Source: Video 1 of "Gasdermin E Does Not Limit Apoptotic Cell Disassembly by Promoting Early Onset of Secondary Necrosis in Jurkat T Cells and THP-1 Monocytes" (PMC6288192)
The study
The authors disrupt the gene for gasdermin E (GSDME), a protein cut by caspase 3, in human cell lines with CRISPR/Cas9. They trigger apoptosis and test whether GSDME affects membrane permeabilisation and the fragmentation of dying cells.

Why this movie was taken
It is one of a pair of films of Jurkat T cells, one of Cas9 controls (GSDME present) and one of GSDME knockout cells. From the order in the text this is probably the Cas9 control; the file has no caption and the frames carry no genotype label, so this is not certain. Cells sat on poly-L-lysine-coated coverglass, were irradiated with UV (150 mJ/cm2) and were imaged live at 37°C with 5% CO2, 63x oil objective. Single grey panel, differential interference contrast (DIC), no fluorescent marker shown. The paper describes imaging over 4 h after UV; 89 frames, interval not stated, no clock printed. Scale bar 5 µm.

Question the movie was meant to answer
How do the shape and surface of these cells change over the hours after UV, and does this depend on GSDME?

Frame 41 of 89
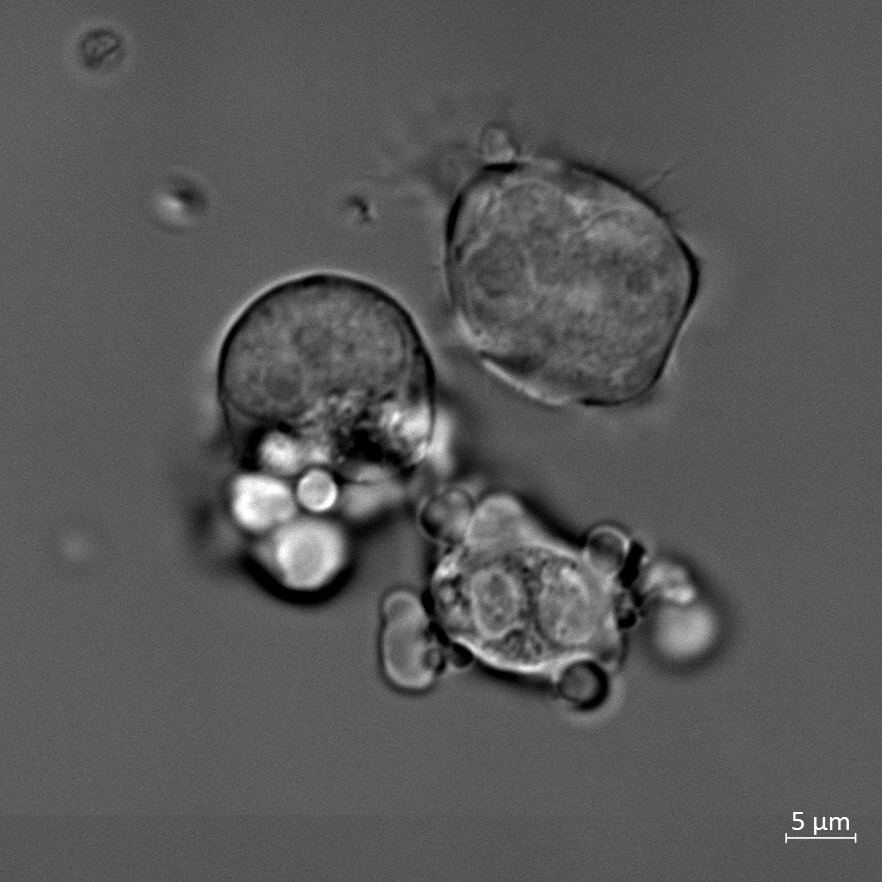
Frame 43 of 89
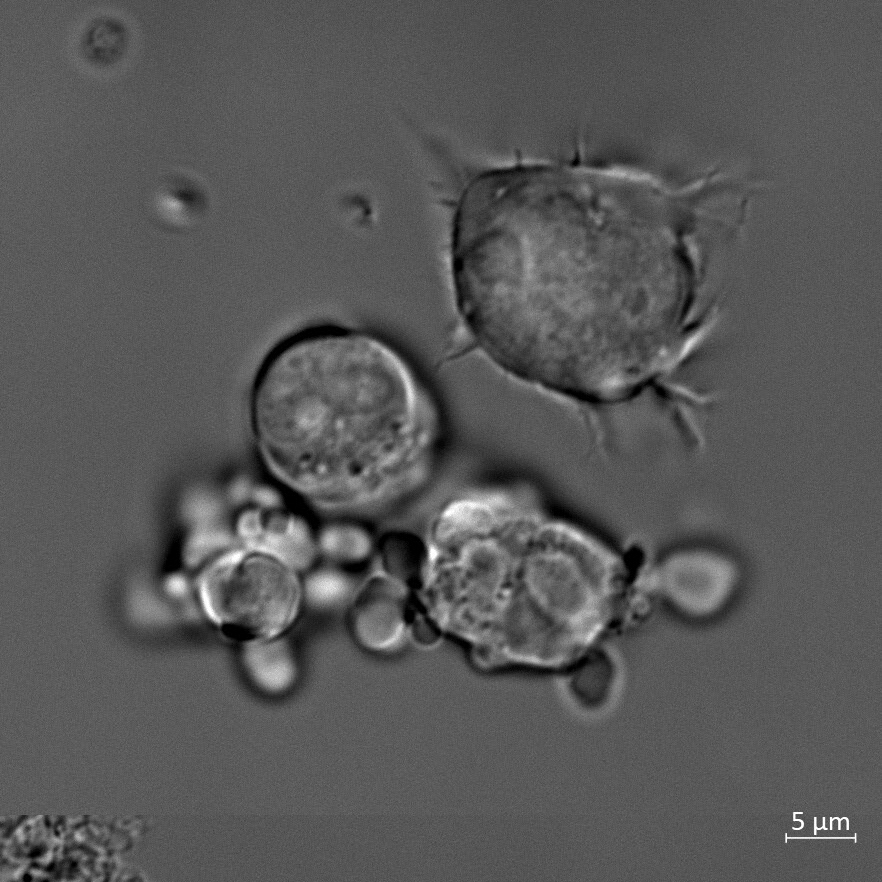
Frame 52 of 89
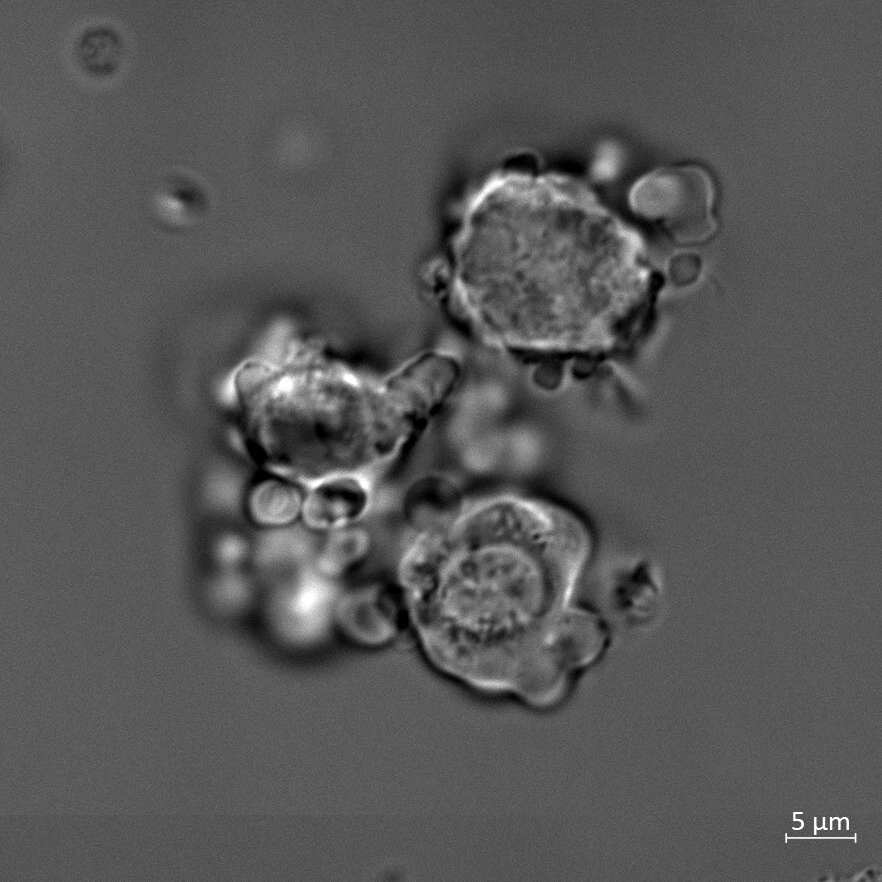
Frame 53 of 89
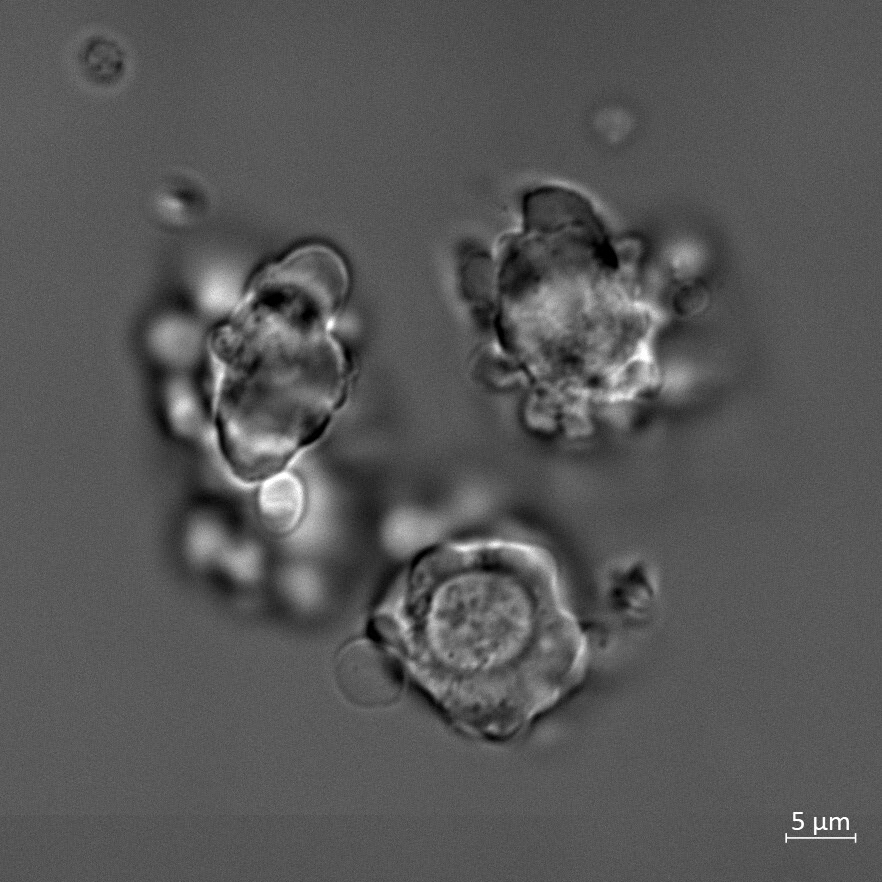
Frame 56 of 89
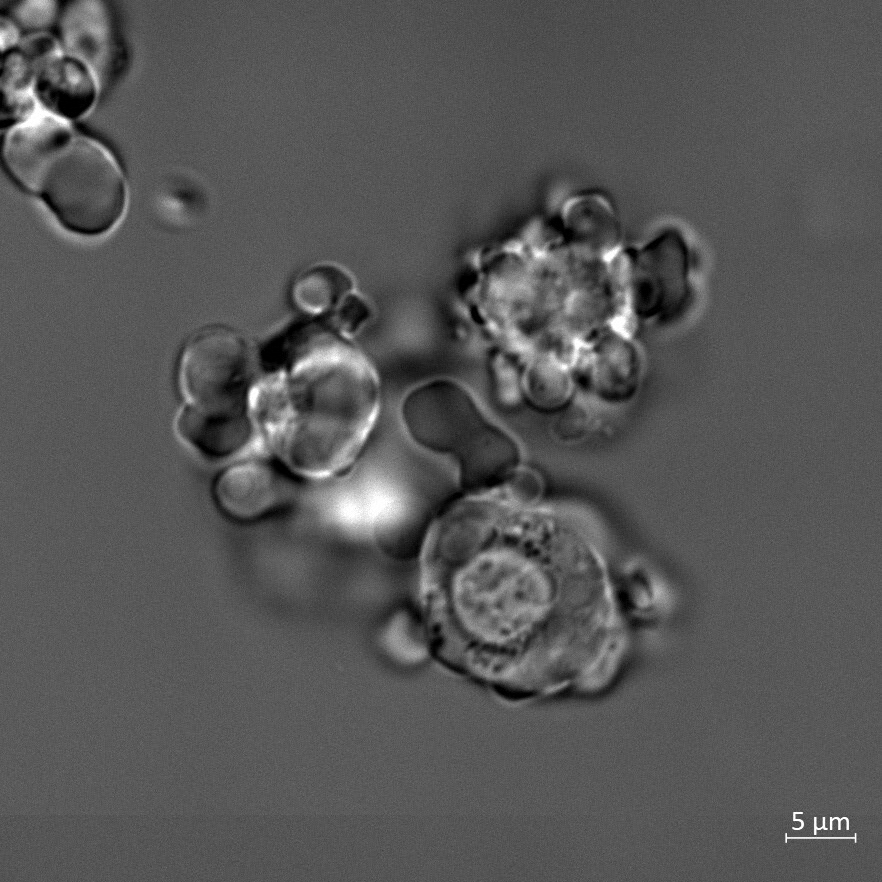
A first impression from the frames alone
Blebs look emptied long before the parent cell loses its rim. Seen: large thin-walled vesicles with almost the same contrast as the medium sit on the isolated cell at frame 36. A similar faint vesicle lies beside it at 53 and 61-62, and another or the same one at 70-89. The cell body keeps granules and a rim until 69 and still reshapes its surface to about 59. Inference: some blebs may have been permeabilised or diluted locally while the body stayed sealed, so permeabilisation would begin bleb by bleb rather than as one whole-cell event. The vesicles also remain as closed outlines after the parent ruptures, so an emptied membrane need not collapse. This bears on the question because caspase-cut GSDME forms pores in other work. A bulk dye readout could mix leaky blebs with leaky cells.

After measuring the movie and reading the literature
One pale bleb precedes its cell's collapse
A dying T cell carries up to three faint, thin-walled bubbles before it collapses, one of them followed in 62-89, but in none of the three was a full bubble seen to empty, and leakage was not tested.

A dying T cell throws out blebs, and the question is whether some empty before the cell breaks. The decisive tests, for contents, dye entry, neck continuity and depth, cannot be run on these files. Three pale vesicles were counted at one cell before its collapse. In none was a full bleb seen to empty, and only one was followed for more than a frame.

That one is about 3.8 µm across. It is clear at frames 60-62 and 64, and a vesicle of matching place, size and contrast is there from 70 to 89, though it is shadowed at 65-69. When only rims of similar sharpness are compared, its rim measures 14-27 grey levels in nine frames, against 59-86 in three other blebs. Out of focus it brightens by 5-12, against 24-97. Low refractive index, hence dilute contents, is a fair inference. It already looked so while the parent kept its rim and granules, ten frames before the parent turned granular at 70. It does not step down at that collapse.

The other two are less clear. The frame 53 vesicle is just as weak (16) but cannot be tracked. The frame 36 outer lobe is intermediate (30). Lobes in the same place are bright at 37, so if they are the same object it was not empty. These two values count against my first view that both were focus alone.

Paleness by itself still misleads. In Video 2 one bleb's rim falls from 149-186 to 37-53 and returns above 100 while its cell is still blebbing, and then it merges with the body. On the upper cell here, a clear bleb reads +6, then +42 one frame later. No lastingly pale small vesicle was found in Video 2, though only one was measured.

So the thin vesicle may be a swollen bleb with intact membrane, a body left by neighbours that press on this edge at 54-59, a leak on a sealed cell, or a leak shared with a parent that stopped blebbing at 60. I put local leakage on a sealed parent near 15%.

The paper, including all listed figures and supplements, scores lysis in bulk or per flow event, not per bleb. Isolated apoptotic bodies lysing one by one are already reported (PMC12401683). What would be new is leakage in a bleb still attached to a sealed cell, which this movie neither shows nor excludes. Genotype is presumed from text order, so nothing here bears on GSDME.

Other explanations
For the upper-left vesicle, rough shares.
A. Bleb-by-bleb permeabilisation on a sealed parent, 15%. For: weak signal while the parent keeps rim and granules. Against: 0 of 3 seen emptying; no dye; parent rounding at 60 leaves sealing open.
B. Water-rich swollen bleb, membrane intact, 35%. For: frame 36 outer lobe is weak in focus yet apparently refractile at 37; large clear blebs on other cells. Against: no direct test.
C. Body from a neighbour or debris, 25%. For: neighbours' blebs press on this edge at 54-59. Against: stays with the cell to 89.
D. Parent already permeable from about 60, both leaking, 15%. For: blebbing stops, cell rounds. Against: contrasted rim and granules to 69.
E. Focus only, 10%. For: reversible paling elsewhere. Against: matched-sharpness test and weak defocused signal.

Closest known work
Nearest, PMC12401683 (opened at passages; overlapping La Trobe group): isolated apoptotic bodies lyse within hours; FITC-dextran exclusion scored per vesicle shows intact and lysed bodies side by side, NINJ1-dependent. Same: integrity lost vesicle by vesicle. Left as new, if true: loss in an attached bleb before its parent collapses; not demonstrated here.
PMC8720079 (opened at passages): dextran enters L929 cells before nuclear dye, and shed blebs confound bulk dextran loss. Differs: cell-level.
PMC6294780 (opened at passages): balloon-like blebs coincide with whole-cell integrity loss in pyroptosis and necroptosis.
PMC10611922 (abstract only): organelles stay in pyroptotic corpses after soluble protein leaves.

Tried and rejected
My first reading that frames 36 and 53 are focus effects alone: weakened by a check, where both stay weak at matched rim sharpness. Interior grey level as a measure of emptiness: rejected, since live cells read only +7 to +11. Circle search: no output, then mainly background. First fits drifted; a check arcs were not focus-matched and some were misplaced; a check supersedes it for small vesicles (fits at 60, 86, 88 and f56 failed, and f42, f43, f57, f36 inner and Video 2 f48 were too blurred, so not used). Parent radius scatters, not used. No duplicate frames. Interval not stated, so no minutes claimed.

